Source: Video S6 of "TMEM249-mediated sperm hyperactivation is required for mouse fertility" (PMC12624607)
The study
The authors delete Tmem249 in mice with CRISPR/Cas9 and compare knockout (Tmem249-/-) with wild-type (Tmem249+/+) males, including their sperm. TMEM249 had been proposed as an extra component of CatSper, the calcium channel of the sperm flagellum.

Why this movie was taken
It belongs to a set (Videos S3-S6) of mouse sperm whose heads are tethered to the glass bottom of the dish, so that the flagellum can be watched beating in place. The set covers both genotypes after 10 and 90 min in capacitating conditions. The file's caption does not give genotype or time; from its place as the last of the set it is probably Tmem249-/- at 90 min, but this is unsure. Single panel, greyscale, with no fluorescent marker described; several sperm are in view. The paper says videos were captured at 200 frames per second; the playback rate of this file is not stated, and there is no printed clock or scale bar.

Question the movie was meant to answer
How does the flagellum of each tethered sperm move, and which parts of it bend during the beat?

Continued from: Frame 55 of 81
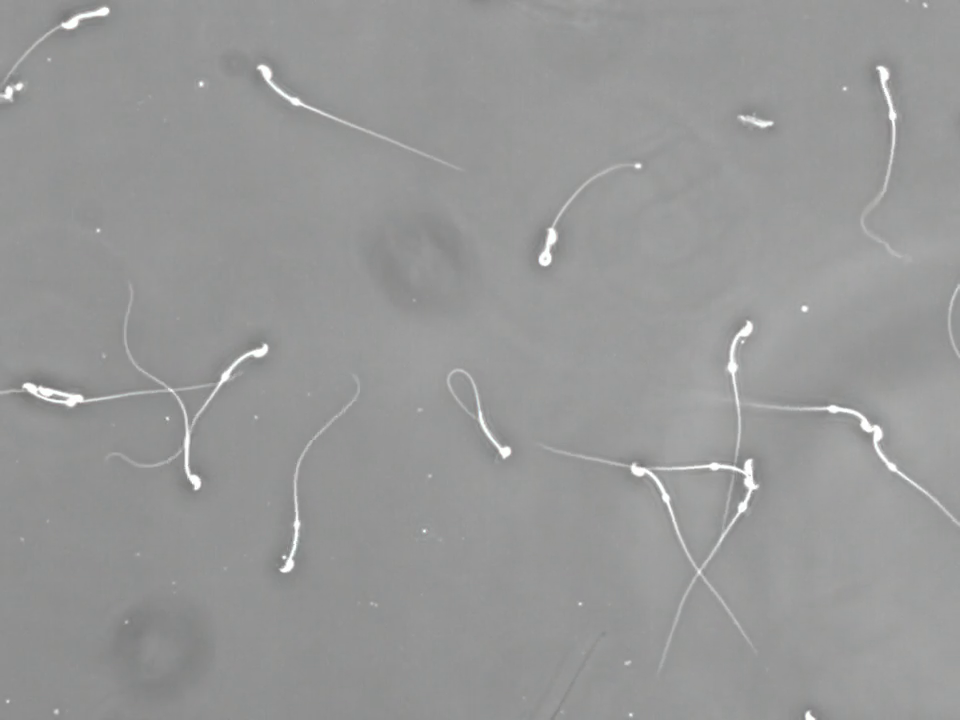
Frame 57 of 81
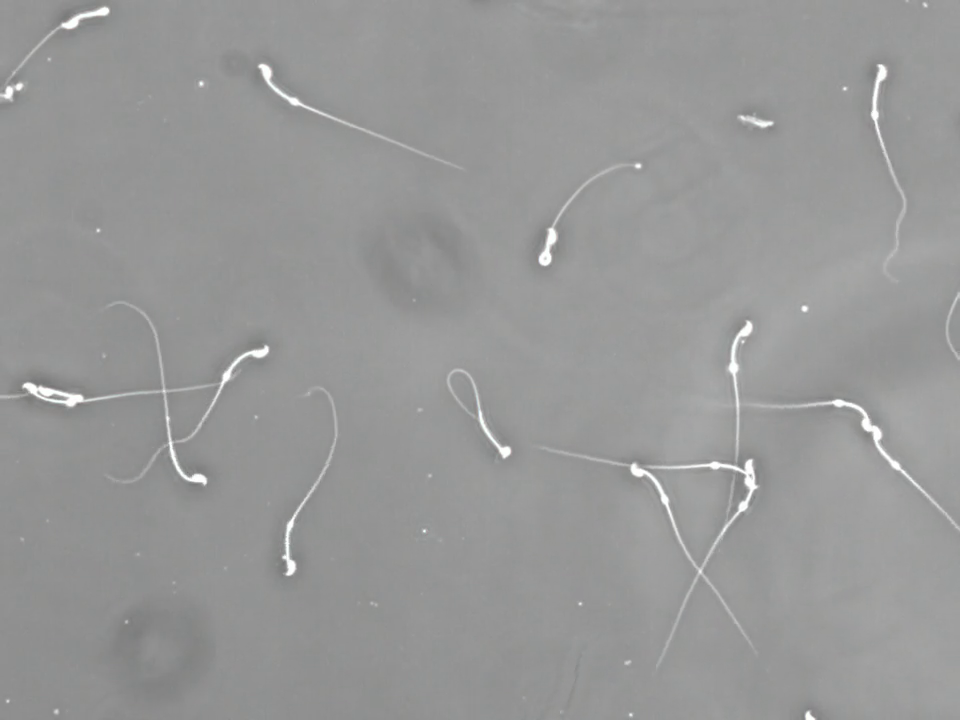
Dyneins in the lower cell of the crossing pair are bending the proximal flagellum again soon after its apparent pause. The midpiece goes from nearly straight to moderately curved to sharply arched, levering the tethered head round, while the principal-piece bends move outward until one broad hook remains near the tip. The stiff mitochondrial region is therefore actively bent along with the rest of the beat, and the earlier hold was not lasting motor failure, which makes low ATP somewhat less likely.

The lone cell also passes its bends tipward: a new opposite bend forms in the proximal principal piece, then broadens outward as the midpiece swings to its other side. The upper partner differs, keeping its midpiece arched while its principal piece reshapes into alternating bends.

The upright cell's midpiece swings progressively across instead of regaining its shape in two frames, so its two-frame cycle is not constant. The isolated arched and looped cells remain still, and the clustered tails barely shift; genotype and hyperactivation remain unresolved.

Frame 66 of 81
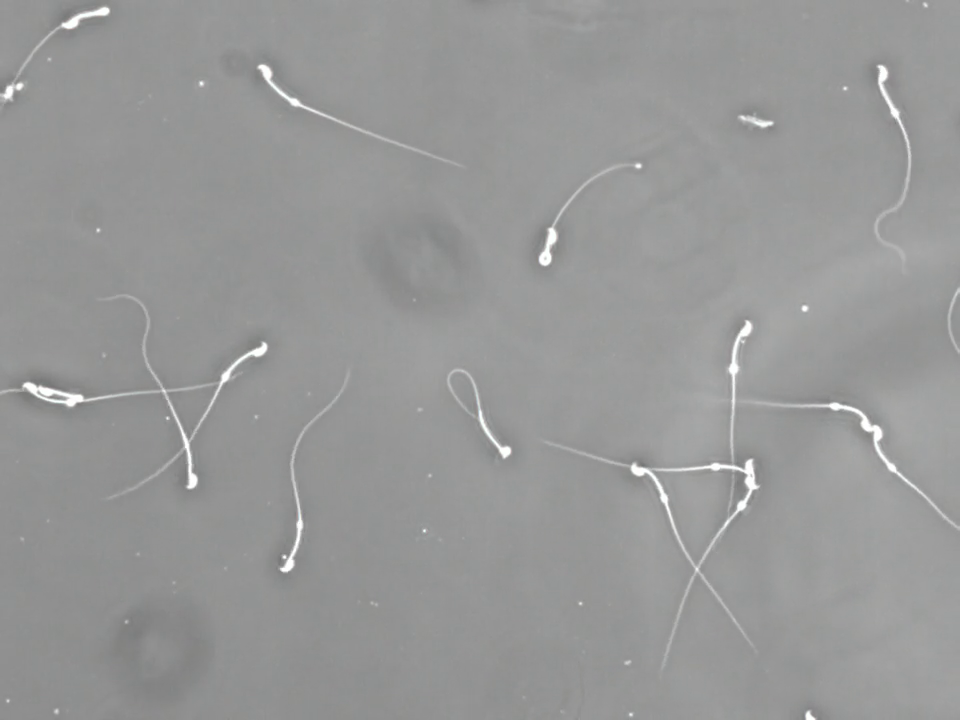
Dynein activity in the upper cell of the crossing pair is oscillating in the principal piece while its midpiece stays arched to one side. The distal tail runs through an S shape, a tight hook and a broad curve, ending nearly straight, yet the proximal arch barely relaxes. A sustained bias in sliding near the head, superimposed on the travelling beat, would explain this. This cell bent both ways earlier, so the bias is probably regulated and not a fixed deformity; calcium is one possible regulator, but adhesion of the midpiece to the glass could also hold it.

The lower cell opens its arch, restores it within a frame, keeps it for a while, then bends the opposite way close to the head, pivoting it. That repeats its hold-then-switch pattern.

The lone cell swings its midpiece to both sides and regains similar shapes after five or six frames, a more balanced beat. The upright cell ends with a deep distal S. The looped cell stays still, and the isolated arched and clustered cells barely shift.

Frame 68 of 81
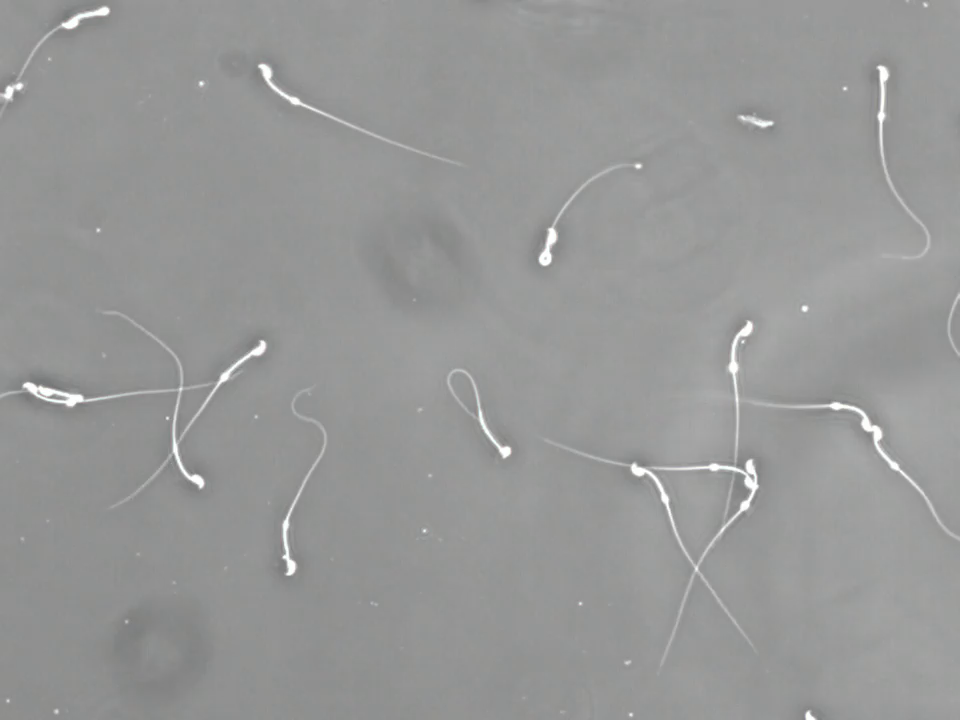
Dynein-driven bends appear to travel tipward in the lone cell and the lower cell of the crossing pair, with the midpiece reversing behind them. In the lone cell, the midpiece curve of the previous frame is matched by a same-sided bend well out in the principal piece. The bend ahead of it has tightened into a hook near the tip, and the midpiece now bows slightly the other way.

The lower cell of the crossing pair follows the same order, but with a much deeper midpiece arch toward its habitual anti-hook side, which swings the head round. Its opposite bend was therefore brief, again suggesting unequal sliding on the two sides. The upright cell exchanges an S-shaped tail for a deep distal hook as its midpiece straightens, but its beat is too fast for this one step to show which way the bend moved.

The upper partner's midpiece arch partly opens, so firm adhesion to the glass is a less likely explanation for its long hold. One clustered tail gains a distal curve beyond an almost fixed midpiece; the isolated arched cell barely shifts, and the looped cell stays still.

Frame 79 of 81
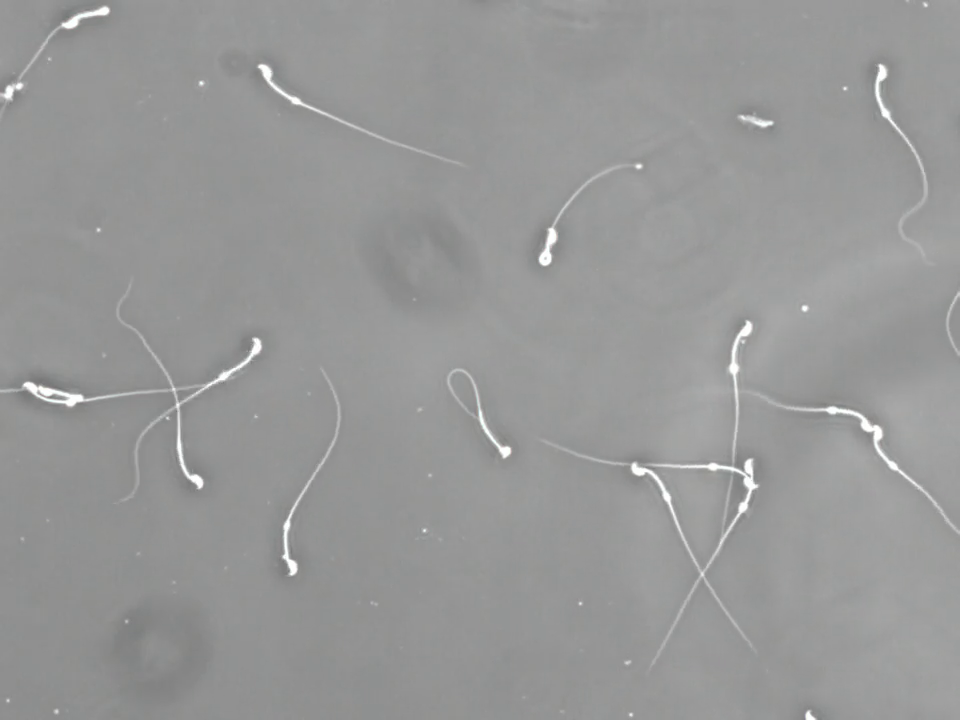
Dynein activity in the upper cell of the crossing pair finally switches sides near the head. Its midpiece stays arched to the anti-hook side, to varying degrees, through most of the interval, then curves the opposite way and pivots the tethered head. A deep bend on the original side now sits in the principal piece, consistent with the old arch travelling tipward. The proximal bias is therefore long-lasting but reversible, which argues further against fixed deformity or adhesion.

The lower partner relaxes and re-forms its midpiece arch twice on its habitual side, with a sharp distal hook at the end, so unequal sliding persists. In the lone cell, the midpiece swings across and back while a proximal principal-piece bend moves outward; its shape then changes little, partly because frames repeat there and perhaps because the file catches it near the same beat phase, so this need not be a slower phase. The upright cell ends with its midpiece curved and opposing bends beyond.

One clustered tail curves slightly; the isolated arched cell barely shifts, and the looped cell stays still. The active flagella bend along both regions, but this does not settle genotype or hyperactivation.

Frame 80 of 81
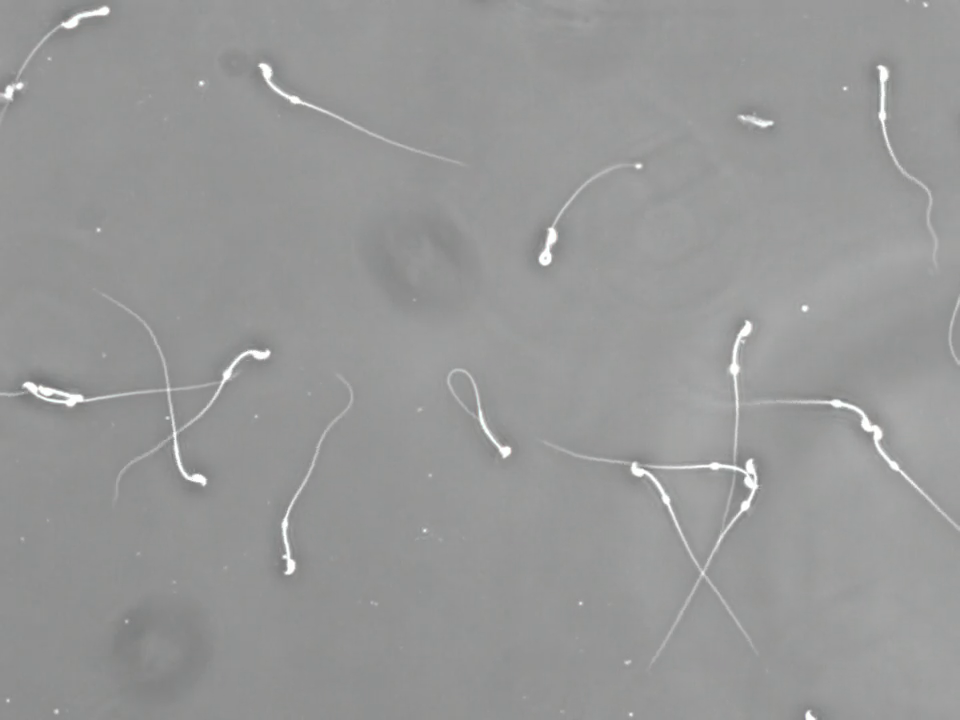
Dynein-driven bends appear to travel tipward in three of the four active sperm. The upper cell of the crossing pair shows this most clearly: the midpiece has arched back to its habitual anti-hook side, pivoting the tethered head, while the brief opposite curve now lies in the proximal principal piece and the older deep bend has moved outward. The reversal was thus a short phase of the beat, and sliding near the head again favours one side.

The lower partner deepens its habitual midpiece arch as its distal hook disappears, probably having run off the tip. In the lone cell the principal-piece bend moves outward and tightens into a hook as the midpiece nearly straightens. The upright cell's midpiece straightens too, with a bend just beyond the junction, but its fast, undersampled beat does not show whether that bend came from the midpiece.

In the cluster, one tail loses its distal curve while its midpiece barely moves, so weak distal activity persists there. The looped and isolated arched cells stay still. Both regions bend in the active cells, but genotype and hyperactivation remain unresolved.

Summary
Axonemal dyneins slide microtubule doublets using ATP, and regulated sliding on alternating sides bends the flagellum. Because the heads are tethered, this force swings the tail and pivots the head. At a true 200 frames per second the 81 frames would span about 0.4 s. However, 24 frames exactly repeat the one before, and the real steps are too large for 5 ms, so many captured images were probably skipped; I give frame numbers only.

Four tethered sperm beat throughout: the lone cell, the upright cell and the crossing pair. Bends clearly run tipward in the lone cell and more weakly in the lower cell of the pair (best at frames 28–29, 38–45, 57, 68); the upright cell beats too fast for this file to show direction. The lone cell swings its midpiece fairly evenly. The crossing pair is biased to the anti-hook side, away from the head's hook: the midpiece is bent that way by more than 10° in 43 of 56 distinct images of the lower cell and 48 of 54 traced in the upper, and pro-hook curves are brief (frames 38, 64–66 and 79). The upright cell's anti-hook arch is deeper early on, averaging about 36° in the first third and 17° later.

The isolated cell and several clustered cells keep an arched midpiece and a nearly straight tail, with at most small distal bends. The looped and short arched cells do not move. One untethered, out-of-focus sperm swims out of view by about frame 61.

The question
The movie answers this partly. In all four active sperm the midpiece and principal piece both bend: the midpiece arches, straightens and can reverse, while one or more bends occupy the principal piece (best at frames 23, 28–29, 38–41, 57, 68 and 79–80). The proximal flagellum is therefore flexible in these cells. In the weakly moving cells it is nearly fixed, arched anti-hook where the hook is visible, and any bending is mostly distal (frames 29, 45, 55, 68). That second group resembles capacitated CatSperζ-null sperm, which stay bent anti-hook, with a rigid proximal flagellum and beating only near the tip (PMC5362262).

Sustained anti-hook bias with little pro-hook bending would fit weak CatSper signalling, but it does not prove it. In the preceding movie of the set, four tethered sperm swing their midpieces widely; nearly still cells also occur in the two earlier movies, so arrest alone is not specific. Beat rate and hyperactivation cannot be judged, and neither genotype nor capacitation time is confirmed for any of these files, so this movie alone cannot show whether TMEM249 matters.

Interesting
1. The crossing-pair cells hold an anti-hook midpiece bend for many frames, then release it briefly. Reduced CatSper calcium entry, another calcium source or delayed dynein switching could cause this. I am confident of the asymmetry and its side, but not of its cause. Calcium imaging at full frame rate, scoring pro- and anti-hook bends in both genotypes, with and without external calcium, would test it.

2. Several weakly motile cells share an anti-hook midpiece arch and a nearly straight tail. This may be an arrested posture from lost CatSper signalling, low ATP or adhesion. The posture is clear; the cause is a guess. Viability staining, ATP measurement, and a calcium ionophore pulse to bypass the channel would separate these.

3. Some clustered tails bend distally beyond an almost fixed midpiece. Distal motors may work semi-independently, perhaps on local glycolytic ATP, or contact may restrain the midpiece. I am moderately sure of the motion. Inhibiting glycolysis or mitochondrial respiration separately in isolated, tethered cells would distinguish the explanations.

